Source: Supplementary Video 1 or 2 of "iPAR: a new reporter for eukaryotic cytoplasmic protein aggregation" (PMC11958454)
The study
The authors build a copper-inducible fluorescent reporter of cytoplasmic protein aggregation, a misfolded carboxypeptidase Y (ΔssCPY*) fused to monomeric EGFP, and use it in live budding yeast, Saccharomyces cerevisiae, to follow aggregates under stress and during division.

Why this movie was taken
It is one of two confocal time-lapses of dividing cells, made after 2 h of copper induction including 1 h of heat shock at 37°C. Green is the ΔssCPY*-mEGFP reporter, merged with transmitted light (grey). Magenta should be the red-channel organelle marker: either Nrd1-mCherry (nucleus) or FM4-64 dye (vacuole). Which of the two this file shows is unsure. Single merged panel. The methods give 3 µm thick optical sections every 10 min over 90 min, but the file has 15 frames, so the interval here is uncertain. No clock or scale bar is known.

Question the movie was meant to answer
As a cell divides, where are the reporter's aggregates and the labelled organelle in mother and daughter over time?

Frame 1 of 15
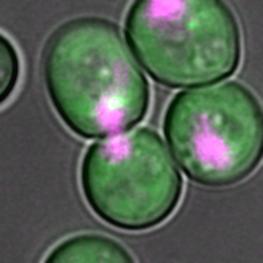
These budding yeast are handling a misfolded protein while they divide. ΔssCPY*-mEGFP lacks the signal sequence that would send it into the ER, so it stays in the cytosol. There, chaperones and the proteasome normally refold or destroy such proteins, and the excess, especially after heat shock, gathers into inclusions. In other yeast studies, inclusions often sit beside the nucleus or vacuole and are largely kept in the mother, giving the daughter a cleaner start (PMC5331209). The movie tests whether that holds here.

The central pair is a mother with a large bud, and the labelled organelle spans the neck as an hourglass, one lobe in each cell. It is almost certainly the nucleus marked by Nrd1-mCherry: its lobes are filled solid, whereas FM4-64 in the study's companion movie draws vacuoles as hollow rings. Nuclei also enter large buds, while vacuoles enter small ones (PMC8627559). The hourglass could be early anaphase, with a spindle not visible here pushing the nucleus apart, or a nucleus that dynein holds across the neck during a delay before anaphase (PMC4572706).

Much of the reporter is still diffuse in both cytoplasms, but the mother holds one bright aggregate against her nuclear lobe, on the side away from the neck; the bud shows none as bright. In a 3 µm optical section, their overlap cannot separate contact from a position inside the nucleus. A neighbouring cell also has a smaller focus near its nucleus.

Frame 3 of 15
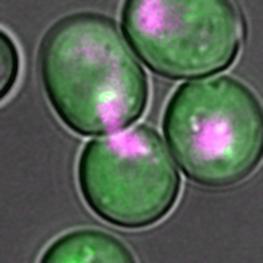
The mother is keeping her aggregate while more of the dividing nucleus enters the daughter. The bud's lobe enlarges and slants away from the neck, still joined to the mother's lobe, as a nucleus would if pulled or pushed into the bud along the spindle. A faint arm of label, only a stub at first, now curves from the mother's lobe deep into her cytoplasm, around a darker vacuole-like area. It is probably a nuclear extension. Other studies find that nuclei delayed in mitosis grow such flares next to the nucleolus (PMC10298490) and can bend around the vacuole (PMC9375157). Its weak Nrd1 signal could mean that it is thin, partly out of the section, or nucleolar.

The aggregate shifts from one side of the mother's lobe to the other, then to its neck-distal end. It moves yet stays beside the nucleus, suggesting a loose tether or confinement rather than a fixed anchor. The bud shows only weak, passing specks.

The right-hand neighbour's nucleus becomes rounder, with small foci around it. The lowest cell shows a brighter inclusion, either newly gathered reporter or one drifting into the section.

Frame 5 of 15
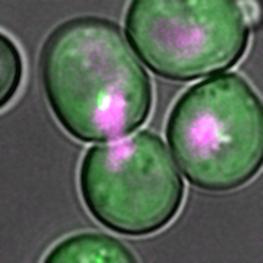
The nucleus has not progressed steadily into the daughter. The bud's lobe has shortened back toward the neck while the mother's lobe has broadened, and the two remain joined. This argues against a committed anaphase, in which the lobes should move apart. The nucleus may instead be held across the neck, with dynein pulling on astral microtubules. In yeast delayed before anaphase by a DNA-damaging drug, dynein draws the nucleus into such a bowtie across the neck (PMC4572706); heat or proteotoxic stress could cause a comparable delay here. A lobe tilting out of the section could look similar.

The mother's aggregate stays against her lobe throughout, still on the mother's side of the neck, so it was not carried along as the nucleus shifted. The bud still shows no comparable focus.

In the right-hand neighbour, the foci seen around the nucleus give way to a small cluster on one side, suggesting regrouping or movement out of focus. The upper cell's bright focus appears only briefly, probably crossing the section.

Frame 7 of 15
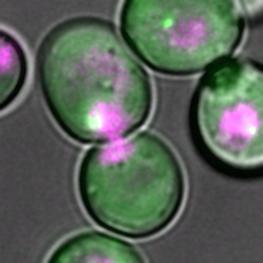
The mother is still holding her aggregate while the nucleus stalls across the neck. Its two lobes stay joined, and the bud's lobe broadens just inside the neck rather than moving deeper, so the movie still shows no completed separation. A delay before or early in anaphase remains the best reading.

The aggregate travels around the mother's lobe, from its neck-distal end to its flank nearer the neck, yet does not enter the bud. Closeness to the neck therefore isn't enough for inheritance; its size, a loose tether to the nucleus, or the nucleus filling the neck could each hold it back. In other work, the mother's inheritance of juxtanuclear inclusions depends on their association with the nucleus (reviewed in PMC4635334). The mother's faint arm now forms a wider arc, as expected of a nuclear extension bent around a vacuole.

The upper cell's bright focus is back beside its nucleus after being absent, supporting passage through the section rather than dissolution. The right-hand neighbour has shifted or rolled, so its regrouped foci cannot be read as fusion.

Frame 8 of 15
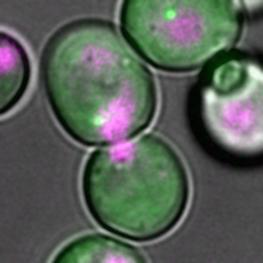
The mother keeps her aggregate as the nucleus shifts back toward her. Her lobe lengthens away from the neck while the bud's narrows to a small knob, still joined through the neck. That again suggests small back-and-forth movements rather than steady anaphase, though tilt through the section could contribute. The aggregate stays at the lobe's flank near the neck, looking smaller and less overlapped with the label. Part of it may have left the section, so this isn't evidence of clearance. The bud still has no comparable focus.

The mother's arc now appears as a distant patch plus a tail from the main lobe, with weakly labelled cytoplasm or vacuole between. A nuclear extension bent around a vacuole would look like this if its middle left the section, so the gap need not mean that it has broken.

The upper cell's focus persists beside its nucleus. The right-hand neighbour's focal change reveals a small, bud-like body carrying diffuse reporter; its lost aggregate probably left focus.

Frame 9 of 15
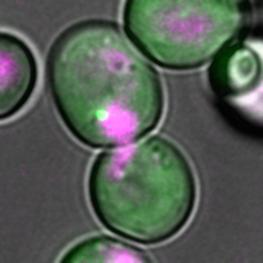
The nucleus is reaching into the daughter again while the mother keeps her aggregate. Her lobe has drawn up into a compact, brighter mass at the neck, and the bud's short knob has become a narrow finger slanting deeper inside, still joined to it. The finger's tip gains less than a tenth of the bud's diameter, so this is a small excursion rather than entry of the nucleus. It fits repeated tugging on the leading spindle pole, though no spindle is labelled and tilt could add to it.

The aggregate is bright again at the same flank of the mother's lobe, so its earlier dimming was probably movement through the section, not clearance. The nucleus has extended without taking it along. The bud has only faint specks, one at the finger's tip, too weak to call inheritance.

The mother's distant patch now surrounds a dark spot, perhaps a lipid droplet or small vacuole pressed against the nuclear extension. The upper cell's focus has vanished again while its nucleus blurs, consistent with leaving the section.

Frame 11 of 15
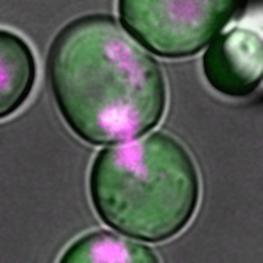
The mother still appears to retain the aggregate as more of the nucleus pushes into her daughter. The bud's finger first shortens and fades, then returns as a broader, brighter wedge, still continuous through the neck with the mother's lobe. The wedge reaches about a third of the way into the bud, deeper than any earlier excursion, and the two lobes' centres lie farther apart than before. Another reversal followed by this deeper push could be the end of the delay, but there is still no separation, and nuclear rolling through the section could add to it.

The aggregate no longer stands out at the lobe's flank. A pale patch, where strong reporter signal overlaps the label, appears within the lobe instead, first toward that flank and then nearer the middle. The aggregate has probably slid over or under the nucleus; overlap in a 3 µm section does not show that it entered. Its softer signal may reflect defocus rather than dissolution. The bud still has no comparable focus.

The mother's distant patch now extends as a strand toward the main lobe, leaving a gap. This strengthens the idea of a nuclear arc around a vacuole-like region, partly out of the section.

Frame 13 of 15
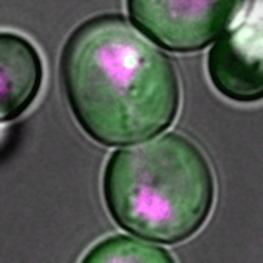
The nucleus has now been pulled apart, and the mother keeps an aggregate with her share. The daughter's share leads: a dim mass appears deep in the bud, trailing a faint thread through the neck, while most of the label is still a rounded mass just behind the neck in the mother. Her mass then swings to her neck-distal end, leaving compact masses far apart with only weak traces between them. After the long hold, this quick separation along the mother-bud axis is what anaphase spindle elongation would produce, with the nuclear bridge thinning as it stretches. The earlier hold was therefore a delay, not a permanent stall.

The mother's mass now occupies the site of her distant patch, so it has moved into, or drawn in, the nuclear extension there. Other studies describe nuclear flares beside the nucleolus during mitotic delay (PMC10298490), which could explain the arc.

The aggregate is lost from view midway, then a bright one appears at the mother's mass. If it is the same inclusion, it had not dissolved and travelled most of the mother's length with her nucleus, supporting a tether, though contact isn't proven. Small pale spots flank the bud's mass, none comparable.

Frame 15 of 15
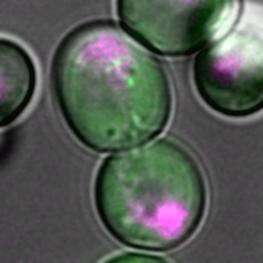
The two nuclear masses move farther apart before settling, as in late anaphase. Their separation grows from about 1.3 to 1.6 times the distance between the cell centres, mostly by frame 14, and each ends against its cell's neck-distal end. The daughter's mass stays bright, and its trailing tail shortens to a side lobe curled around a dark, vacuole-like area. This could be stretched envelope recoiling after the bridge thinned, with the vacuole shaping what remains. The mother's mass turns dim and grainy while the daughter's does not, probably because it has tilted or risen out of the section rather than lost its label.

That also limits what can be said about the aggregate. Its bright signal fades to a pale patch within the mother's mass, then to specks and a small, sharp focus on the neck-facing edge. This may be the same inclusion seen partly out of plane, or a smaller one; fragmentation can't be excluded. Faint specks lie near the neck on both sides, and a pale spot flanks the daughter's mass, so minor inheritance is possible. No bright inclusion was seen entering her, consistent with retention by the mother, but cytokinesis isn't resolved.

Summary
These yeast make a misfolded protein, ΔssCPY*-mEGFP, that stays in the cytosol. After heat shock most remains diffuse, but some gathers into inclusions. The central mother holds one bright inclusion beside her nucleus (Nrd1-mCherry), which spans the neck into her large bud.

From frames 1 to 11 the nucleus is held across the neck. Its bud lobe makes small excursions: it retracts to a knob (frame 8), extends as a finger (frame 9), fades back (frame 10) and then pushes deepest (frame 11), always joined to the mother's lobe. The inclusion roams around the mother's lobe without being seen to cross the neck. Between frames 11 and 13 the nucleus separates, the daughter's share leading (frame 12) and the mother's following, as expected of anaphase spindle elongation after a delay. A bright inclusion reappears with the mother's mass. The masses move farther apart by frame 14 and remain so at frame 15, when only a small sharp focus and specks are visible in the mother.

Real times are uncertain: 15 frames span about 140 min at 10 min per frame, or 90 min at about 6 min. Whatever the interval, at least 10 intervals of holding against 2-4 of separation reverses ordinary anaphase, in which the early phase takes about 4 min and the late one about 14 min at 30°C (PMC5771669).

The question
The movie answers this partly. The main inclusion stays in the mother, beside or overlapping her share of the nucleus, whenever it is clearly visible (for example frames 1, 5, 8 and 13). The nucleus is shared: it spans the neck through frame 11, and each cell has its own mass in frames 13 and 15. The daughter never shows a comparable inclusion, only faint specks, so minor inheritance is possible.

Three things limit this. The inclusion is ambiguous in frames 10-12, 14 and 15, so its identity across the separation is inferred; the section cannot separate contact from overlap; and cytokinesis isn't resolved. The marker is inferred too, but firmly: the companion movie shows FM4-64 as hollow vacuole rings, while the label here is solid. In that second division the inclusions, beside the vacuole, also stay in the mother, but two divisions do not make a rule.

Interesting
1. The nucleus is held across the neck long before separating, with its bud lobe moving back and forth by about a tenth of the bud's diameter. Dynein draws nuclei into such bowties during a drug-induced delay before anaphase (PMC4572706); heat or proteotoxic stress might do the same. The hold is well supported, shuttling is only moderately certain because tilt could mimic it, and the cause is unknown. Image labelled spindle poles in z-stacks, with and without heat shock or reporter, and in dynein or checkpoint mutants.

2. The mother's labelled arc (growing from a stub in frame 1, clear in frames 3-11) curves around a vacuole-like area and ends where her mass later settles. It is probably a nuclear extension; during mitotic delays such flares form beside the nucleolus (PMC10298490) and nuclei can bend around the vacuole (PMC9375157). Confidence is moderate. Label nucleolus, nuclear pores and vacuole membrane together.

3. The inclusion moves around the nucleus and apparently follows the mother's mass at separation. This suggests a loose tether that favours retention, in line with reports that juxtanuclear inclusions stay in the mother through association with the nucleus (reviewed in PMC4635334), though crowding or size at the neck could suffice. Confidence is moderate for association, low for tethering. Track it in 3D, and displace the nucleus or disrupt candidate tethers.

